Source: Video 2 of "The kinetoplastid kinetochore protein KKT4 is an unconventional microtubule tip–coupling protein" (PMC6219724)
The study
Kinetochores link chromosomes to spindle microtubules. Those of Trypanosoma brucei are built from unusual proteins, and it was unclear which, if any, contact microtubules. The authors test purified KKT4 with microtubules in vitro and study its location and role in cells.

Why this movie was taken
It belongs to the bead experiments on dynamic microtubules. No cells are present. A polystyrene bead (0.56 µm) is coated with a wild-type fragment of KKT4 (residues 115–343, made in E. coli). Microtubules of bovine brain tubulin are grown from stabilised seeds anchored to the coverslip; their free extensions can grow or shorten. No external force is applied by the laser trap in this recording. Single greyscale panel, no fluorescent marker described; the imaging mode for this movie is not stated. Printed clock in minutes:seconds, 00:00 to 01:56. Scale bar 3 µm.

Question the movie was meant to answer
With no applied force, how does a bead carrying this fragment behave on a dynamic microtubule, and how does its position relate to the filament and its end over time?

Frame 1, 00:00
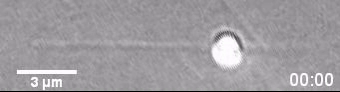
The system is a minimal kinetochore–microtubule attachment: a bead carrying many copies of a KKT4 fragment, beside a microtubule that can change length. The microtubule is a hollow polymer of αβ-tubulin. Its free extension grows by adding GTP-tubulin and, once the stabilising cap is lost, shortens as protofilaments curl outward and peel away. The seed is stabilised and anchored to the glass, so it should persist. In cells, a kinetochore has to hold on to such an end while its binding site is being added to or removed. Purified KKT4 has no motor or other kinetochore proteins to help it here, and the trap applies no load, so the recording tests whether the fragment alone can keep the bead attached and let it follow a changing end.

At the start, one microtubule lies roughly straight, with about 9 µm visible between its far end and the bead. The bead sits in line with it, as expected if KKT4 is bound, though a single frame cannot separate binding from chance overlap. A very faint trace may continue beyond the bead, so KKT4 could be on the lattice side or near the tip; the bead's glare, wider than its true 0.56 µm, hides the contact. Growth or shortening, and which end is the seed, cannot yet be judged.

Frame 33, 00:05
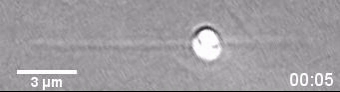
The KKT4 bead is probably diffusing along the side of the microtubule rather than riding its tip. Filament is now clear on both sides of it, running at least 3 µm past the bead, which settles the earlier doubt in favour of lattice binding. The bead wanders back and forth by a few tenths of a micrometre for about four seconds, then moves more quickly toward the long arm of the filament, ending about 1 µm from its start.

That net shift is too large for a 0.56 µm bead merely rocking about one fixed contact, and the long arm's far end stays roughly in place, arguing against the whole filament sliding. Probably individual KKT4–tubulin bonds break and re-form while others hold, letting thermal motion move the bead without motor activity or a shortening end pushing it. The filament beside the bead shifts sideways with it, which supports real attachment. Neither end shows clear growth or shortening, so tip tracking remains untested.

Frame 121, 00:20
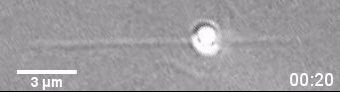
The KKT4 bead stays attached for these 15 seconds but makes no net progress. It jumps about 0.8 µm toward the short arm within half a second near 00:06, is back by about 00:10, goes out again by about 00:16 and returns almost to where it began. Reversals without a preferred direction fit thermal motion, not a motor or a pushing end. The positions span about 1.1 µm, more than a 0.56 µm bead should cover by rocking about one contact, so this stretch supports diffusion along the lattice, although filament flexing may add to the range.

The bead also swings sideways by up to about 1 µm, and the microtubule bends with it: the short arm shifts and tilts while the long arm's far end stays nearly fixed. That far end is therefore probably on the anchored seed side, with the bead on a flexible free extension. Many KKT4 copies probably keep the bead bound as single bonds turn over. At moments the free arm can be traced about 5 µm beyond the bead, with no lasting change in length, so the tip is far away and tip tracking is still untested.

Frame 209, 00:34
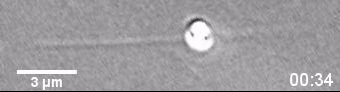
The KKT4 bead stays bound for another 14 seconds and keeps wandering along the microtubule without settling into one direction. It first shifts about 0.5 µm toward the short arm, then about 0.9 µm toward the long arm by 00:24, and drifts back over the next three seconds. From 00:30 it moves about 0.7 µm toward the short arm, stays there for over two seconds, then falls back about 0.8 to 0.9 µm toward the long arm in the last second or so, ending some 0.4 µm from where it began. Such reversals still fit thermal motion, probably with some KKT4–tubulin bonds holding while others turn over, although rocking and filament bending could contribute.

The microtubule again tilts with the bead while its long arm's far end stays nearly fixed, supporting an anchored seed on that side. At 00:27–00:32 the free arm reaches about 5 µm beyond the bead, so KKT4 is on the lattice, far from the tip. That arm fades and reappears several times within seconds, always regaining its full length until it fades again at 00:34. These changes are too fast for growth and shortening, so it is probably swinging out of focus. Tip tracking remains untested.

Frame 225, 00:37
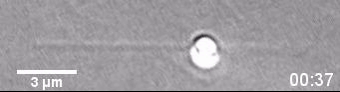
The KKT4 bead remains attached to the side of the microtubule, and over these three seconds it mostly swings around the filament rather than travelling along it. Along the axis it wavers by 0.2–0.4 µm and ends about 0.3 µm nearer the free arm, within its earlier thermal wander. Sideways it moves about 0.8 µm, with one partial reversal, while the filament beside it shifts only about half as far or less and loses its tilt.

The bead therefore goes from slightly on one side of the microtubule to the other. An offset change of about one bead diameter is what pivoting around a surface contact would give, probably with some KKT4–tubulin bonds holding as others exchange. Such rocking could also account for the small axial shift.

The long arm's far end stays put, and the faint free arm is visible again for roughly 4 µm beyond the bead, supporting the focus explanation. The bead is still far from the tip, so tip tracking remains untested.

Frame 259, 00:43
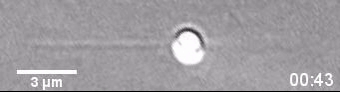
The KKT4 bead has moved along the microtubule lattice while staying attached. For about two seconds it mainly swings sideways by 0.6 µm or so and returns, with the filament tilting first one way and then the other. From 00:39 it travels about 1 µm toward the probable seed side in little more than a second, steps back about 0.4 µm by 00:42, then regains that ground by 00:43. That span exceeds the 0.56 µm bead diameter, about the most that rocking around one contact should allow. The long arm stays straight, in view and fixed at its far end, so bending or filament sliding cannot easily account for the shift either. New KKT4–tubulin bonds probably form ahead as old ones release. The back-step within the run fits diffusion and gives no sign of directed transport.

The free arm comes into view about 6 µm beyond the bead and fades again within about a second. The bead's image tends to enlarge as that arm fades, strengthening the idea that they move together through focus. The tip is far away, and tip tracking remains untested.

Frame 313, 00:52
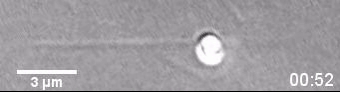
The KKT4 bead has reversed its previous run and travelled back along the microtubule lattice without visibly detaching, and the free arm may have begun to shorten. The bead first drifts about 0.3 µm farther toward the probable seed side, lingers until 00:47, then moves toward the free arm in uneven steps: out about 0.6 µm, partly back, a halt until 00:51, then about 1 µm in little more than a second. The long arm's far end stays fixed as the bead travels about 1.4 µm from its closest approach, returning near its 00:05 position. That exceeds rocking around one contact, and the reversal favours diffusion over directed transport, probably with KKT4–tubulin bonds exchanging while others hold. From 00:47 to 00:51 the bead also swings about 0.7 µm sideways.

The free arm reaches well over 6 µm beyond the bead at 00:44 and is still long at 00:47. It fades near 00:50, and when it reappears at 00:51 its visible end lies about 1 µm nearer the seed. Loss of the stabilising cap would start such shortening, but because the arm is faint and drifts through focus, one reappearance cannot fix the onset. The end is still several micrometres from the bead, so tip tracking remains untested.

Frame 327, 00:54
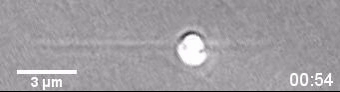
The KKT4 bead reverses again, moving about 1.2 µm along the microtubule toward the probable seed side in roughly two seconds. It first goes about 0.3 µm farther toward the free arm, then returns in uneven steps, quickest at the start, ending about 0.9 µm from its 00:52 position. The long arm's far end stays fixed, and the shift exceeds rocking around one contact. Another reversal within seconds strengthens the case for diffusion along the lattice. Movement this quick suggests that only a few KKT4–tubulin bonds hold at once, or that they exchange rapidly, since many lasting bonds would slow it; that is a guess.

During the return, the bead swings about 0.3 µm sideways and the filament tilts with it, then both level out, as expected if they remain joined.

The free extension is probably shortening. It is visible again, but only about 4 µm beyond the bead, and its end now lies roughly 2 µm nearer the seed than at 00:44. It keeps receding within this interval while the remaining arm stays clear, which focus alone would not readily give. The cap has probably been lost. The bead is still far from the end, so its seedward move is not tip-driven and tip tracking remains untested.

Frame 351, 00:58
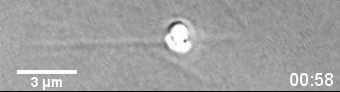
The free microtubule extension keeps shortening while the KKT4 bead takes another short excursion toward the probable seed side. The bead moves about 0.4 µm in the first second, hovers there for about two seconds, then moves about 0.3 µm more. It also swings sideways by up to 0.7 µm while the filament tilts with it, so the two remain coupled. The long arm's far end stays fixed, and this uneven motion still fits diffusion along the lattice.

The free arm's visible end lies about 4 µm beyond the bead near 00:55 but about 3 µm at 00:57–00:58, although the bead itself has moved seedward. That puts the end more than 1 µm closer to the seed in about three seconds, or roughly 0.4 µm/s, continuing the retreat already visible by 00:54. The part of the arm nearest the bead stays in view, so focus is now a weak explanation; protofilaments are probably peeling from an end that has lost its cap. No end has reached the bead, so its seedward motion is not tip-driven, and tip tracking remains untested.

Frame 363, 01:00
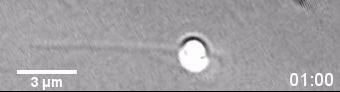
The free microtubule extension goes on shortening, and its end is closing on the KKT4 bead. Its visible end was about 3 µm beyond the bead at 00:58, about 2.3 µm at 00:59 and about 1.5 µm by 01:00. Bead movement accounts for part of this, but the end itself lies about 1 µm nearer the seed. The remaining stub is clear in several moments while the long arm stays visible, so focus cannot easily explain the loss. Probably protofilaments keep peeling away without a cap to stop them.

The bead barely moves at first, then shifts about 0.7 µm toward the approaching end, mostly in the last second. That is opposite to the push of a shortening tip, so it is still probably diffusing on the lattice. It also swings about 0.9 µm sideways, and the filament's tilt reverses with it, so KKT4 remains attached.

The faint slanting trace beside the bead is another microtubule: it has crossed here since the start, while the free arm still ran on beyond the bead. The end has not reached the bead, so tip tracking remains untested.

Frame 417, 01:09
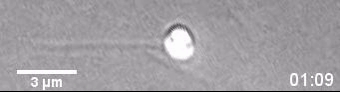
The microtubule's shortening end has probably reached the KKT4 bead, so tip tracking may now be starting. The free stub's visible end moves up to about 0.5 µm toward the seed by 01:03, leaving it just over 1 µm from the bead's centre. It is barely traceable at 01:04 and absent at 01:06, while the long arm stays visible. Focus or the bead's glare could still hide a short remnant.

During this approach the bead only wavers within about 0.5 µm. After 01:06 it moves roughly 0.7 µm seedward in three seconds, with no clear filament ahead of it on the free side. That speed is within known shortening rates, so peeling protofilaments may be pushing the bead or KKT4 may be keeping hold of the receding end. Earlier diffusive runs were just as large, so this one alone does not prove it.

The bead also swings up to 0.8 µm sideways without separating from the filament. The slanting trace beside it at 01:09 is the separate microtubule that has crossed there throughout.

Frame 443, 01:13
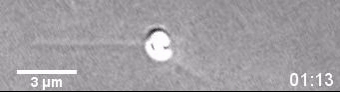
The KKT4 bead is probably now following the shortening microtubule end. It moves another 1 µm or so toward the probable seed side in four seconds, pausing once but never clearly reversing. The long arm's far end stays fixed while the filament visible between it and the bead shortens from about 6.6 to 5.7 µm, and no straight continuation appears behind. Together with the previous run, this averages a little over 0.2 µm/s, a plausible shortening rate and more one-sided than the earlier wandering, though only about half the speed of the free end before it met the bead. Curling protofilaments may push the bead, or KKT4 may rebind tubulin just behind the receding end; these frames cannot separate the two.

The bead still swings sideways by up to 0.7 µm, so its attachment remains flexible.

A faint slanting filament extends about 2 µm past the bead. It is a separate microtubule rather than a bent free arm, since it lay along the same line from the start, when the free arm ran on beyond the bead as its own straight filament.

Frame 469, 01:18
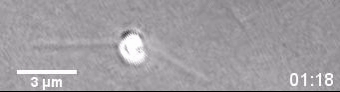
The KKT4 bead continues its one-way run toward the probable seed side, which strengthens the case that it is following a shortening microtubule end. It covers about 1.3 µm in five seconds without reversing, slowly near 01:15 and fastest after 01:16. Since 01:06 it has travelled roughly 3 µm at about 0.25 µm/s, farther and more consistently than its earlier diffusive runs. The long arm's far end stays put, so the filament on the bead's seed side has shortened to about 4.3 µm. KKT4 bonds probably re-form on intact lattice as tubulin is lost behind them, or peeling protofilaments push the bead. The pace is still well below the roughly 0.4 µm/s of the unencumbered end. Multimers of the kinetochore complex NDC80 also slow shortening ends, which was read as direct binding to the end [PMC5940359]; KKT4 may do likewise, although one microtubule's rate can vary on its own.

Sideways swings of up to 0.5 µm show the link remains flexible. The slanting microtubule stays in place and more of it is uncovered as the bead leaves. A short, faint streak straight behind the bead at 01:15–01:17 could be residual tip or bead halo, so the end itself remains unresolved.

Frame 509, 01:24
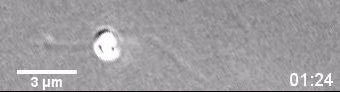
The KKT4 bead pauses, then moves on toward the probable seed side, so it is still probably following the shortening microtubule end. It covers about 1.3 µm in six seconds: a first 0.5 µm, a halt of about three seconds from 01:19 that includes a step back of roughly 0.3 µm near 01:21, and then a renewed run. Since 01:06 it has travelled a little over 4 µm at about 0.24 µm/s. The long arm's far end stays in place, and only about 3 µm of filament remains visible between it and the bead. The halt could be a pause in tubulin loss, and a small backward step is what thermal motion would give if KKT4–tubulin bonds still exchange behind the receding end. Sideways swings are about 0.4 µm.

The slanting filament again stays put while the bead leaves it. A faint streak at 01:22 seems to join it to the bead, with a gap by 01:24, but this filament has held the same line from the start, so the overlap is probably with the bead's halo rather than a trailing arm. The hidden tip still prevents direct proof of tip tracking.

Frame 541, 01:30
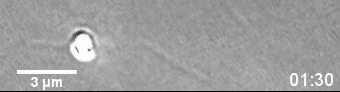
The KKT4 bead is still probably tracking the shortening microtubule end, with no filament trailing behind it. The bead moves another 1.2 µm or so toward the probable seed in six seconds, in uneven steps but without a clear reversal. Since 01:06 it has covered more than 5 µm at about 0.23 µm/s. The filament's far end stays in place, and only about 2 µm remains visible between it and the bead.

A faint bridge to the slanting microtubule reappears at 01:25. By 01:30 that microtubule has stayed put, while the gap between it and the bead has widened with no trace across it. The short streak behind the bead travels with it, as a halo or a small tip remnant would.

Sideways swings are now only 0.2 to 0.3 µm, probably because a shorter extension is a stiffer tether. Whether KKT4 rebinds tubulin or curling protofilaments push the bead remains unresolved.

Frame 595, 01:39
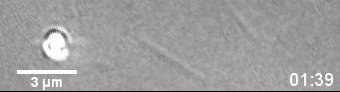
The KKT4 bead is still probably following the shortening microtubule end, but now by run, pause and run. It moves about 0.5 µm toward the probable seed by 01:33, holds position to within about 0.1 µm until 01:37, then advances almost 0.9 µm in less than two seconds. The filament's fixed end now lies only about 1.4 µm from the bead's centre, with little more than a short stub visible between them.

The stall is far quieter than the earlier diffusion on the lattice, so the bead is probably held more firmly, perhaps because shortening paused. Brief sticking to the glass is also possible. The later jump, at over 0.5 µm/s, could be a burst of protofilament peeling, or the bead slipping ahead on intact lattice as bonds released; the hidden tip leaves this open.

The slanting filament stays put behind a clear gap of about 4 µm, further supporting a separate microtubule. Whether shortening has reached the stabilised seed cannot be judged.

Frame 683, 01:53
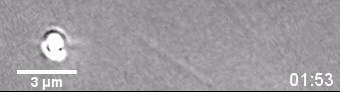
The KKT4 bead has stopped advancing, probably because the microtubule has shortened to its stabilised seed, although a pause with a short extension left is also possible. Over 14 seconds the bead ends only about 0.1 µm farther seedward. It first creeps about 0.4 µm seedward by 01:43, then slips back nearly 0.7 µm within about a second, stays near there until about 01:49, and returns about 0.4 µm by 01:51. At its earlier average of 0.2 µm/s it would have covered almost 3 µm.

The slip away from the seed is slightly larger than the bead, so KKT4 is probably moving on lattice that still lies under or just behind it, such as the seed itself, rather than being pinned at a receding end; rocking about a contact could supply most of it.

KKT4 probably still holds the bead, since a free bead this small would diffuse several micrometres and leave focus in this time. The wavering argues against rigid sticking to glass, and sideways motion of only about 0.2 µm fits a tether close to its anchor.

A faint streak behind the bead comes and goes but keeps to the bead as it shifts, favouring halo or a small remnant over fixed lattice. The slanting microtubule swings independently of the bead.

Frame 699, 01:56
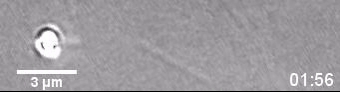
The KKT4 bead is still held near the probable seed and still mobile when the recording ends, so it has survived the microtubule's apparent shortening without visibly coming off. It wavers by only about 0.1 µm until 01:55, then shifts about 0.3 µm farther seedward and 0.2 µm sideways within the last second. This makes rigid sticking to glass less likely. A step this small, within its recent wander, could be thermal motion on a short tether or a little more shortening of a remaining extension, so arrival at the stabilised seed is not established.

The faint streak behind the bead shifts seedward with it, favouring halo or a tip remnant over a fixed filament. The slanting microtubule does not follow.

Across the movie, KKT4 first wandered both ways on the lattice, then from 01:06 moved roughly 7 µm seedward with no applied load. That fits diffusion followed by tip tracking, probably through exchanging KKT4–tubulin bonds, though the hidden contact leaves pushing by curling protofilaments possible.

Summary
A bead carrying many copies of the KKT4 fragment binds a microtubule without motors, other kinetochore proteins or applied load. From 00:00 to about 01:00, KKT4 holds the bead on the lattice, with filament visible on both sides at 00:37. The bead wanders both ways, by up to about 1.4 µm at a time, and swings sideways with the filament. This fits diffusion, probably with some KKT4–tubulin bonds exchanging while others hold.

The free arm keeps its length, flickering through focus, until it begins to shorten at about 00:48, give or take a few seconds. Its end then recedes at roughly 0.4 µm/s, leaving only a stub by 01:00, and probably reaches the bead by 01:06. The bead then moves seedward at about 0.2 µm/s, with small back-steps and pauses at 01:19–01:22 and 01:33–01:37, as the filament ahead shortens. KKT4 may rebind behind the retreating end, or curling protofilaments may push the bead. Advance nearly stops after 01:39. By 01:56 the bead has moved about 7 µm and remains held near the filament's far end.

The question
The movie answers it partly. Without applied force, the KKT4 bead stays attached throughout. It first diffuses along the lattice several micrometres from the tip (00:37), with repeated reversals between 00:38 and 00:54. After the shortening end arrives (01:00–01:06), it moves mainly one way with that end (01:24, 01:56). The distance, direction and lack of a trailing filament make tip tracking the best reading. The slanting filament it leaves behind was there from 00:00, beside the bead's own microtubule, so it is a separate microtubule and not a bent free arm. The bead's glare hides the end, however, so rebinding and pushing cannot be separated. The movie shows no clear growth, has no uncoated-bead control and records only one bead, so it cannot test tracking of growing tips or reliability. Later work from the KKT4 field states that KKT4 holds load-bearing attachments to both growing and shortening tips in vitro [PMC8443799].

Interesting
1. The microtubule end shortens at about 0.4 µm/s while free (00:51–01:00) but the bead follows at only about 0.2 µm/s (01:06–01:39). KKT4 at the end may slow tubulin loss. NDC80 multimers do this, and it was taken as a sign of direct end binding that pure biased diffusion would not predict [PMC5940359], yet KKT4 plainly diffuses on the lattice here. My confidence is moderate for the rate difference and low for the cause, since one microtubule's rate can vary. Comparing many ends with and without beads would test it.

2. The bead can reverse and cover about 1.2 µm in two seconds (00:52–00:54). Few or fast-exchanging KKT4 bonds may hold it. Diffusion is fairly likely; the bond number is a guess. Varying KKT4 density on the beads and measuring diffusion and detachment would test it.

3. After 01:39 the bead stays about 1 µm from the filament's fixed end and slips back nearly 0.7 µm near 01:43. It may be diffusing on a short stabilised seed, or rocking at a paused end. The streak behind it moves with it, so it is likelier halo or a tip remnant than uncovered lattice. My confidence is low. A differently labelled seed and an unbound-bead control would distinguish these.

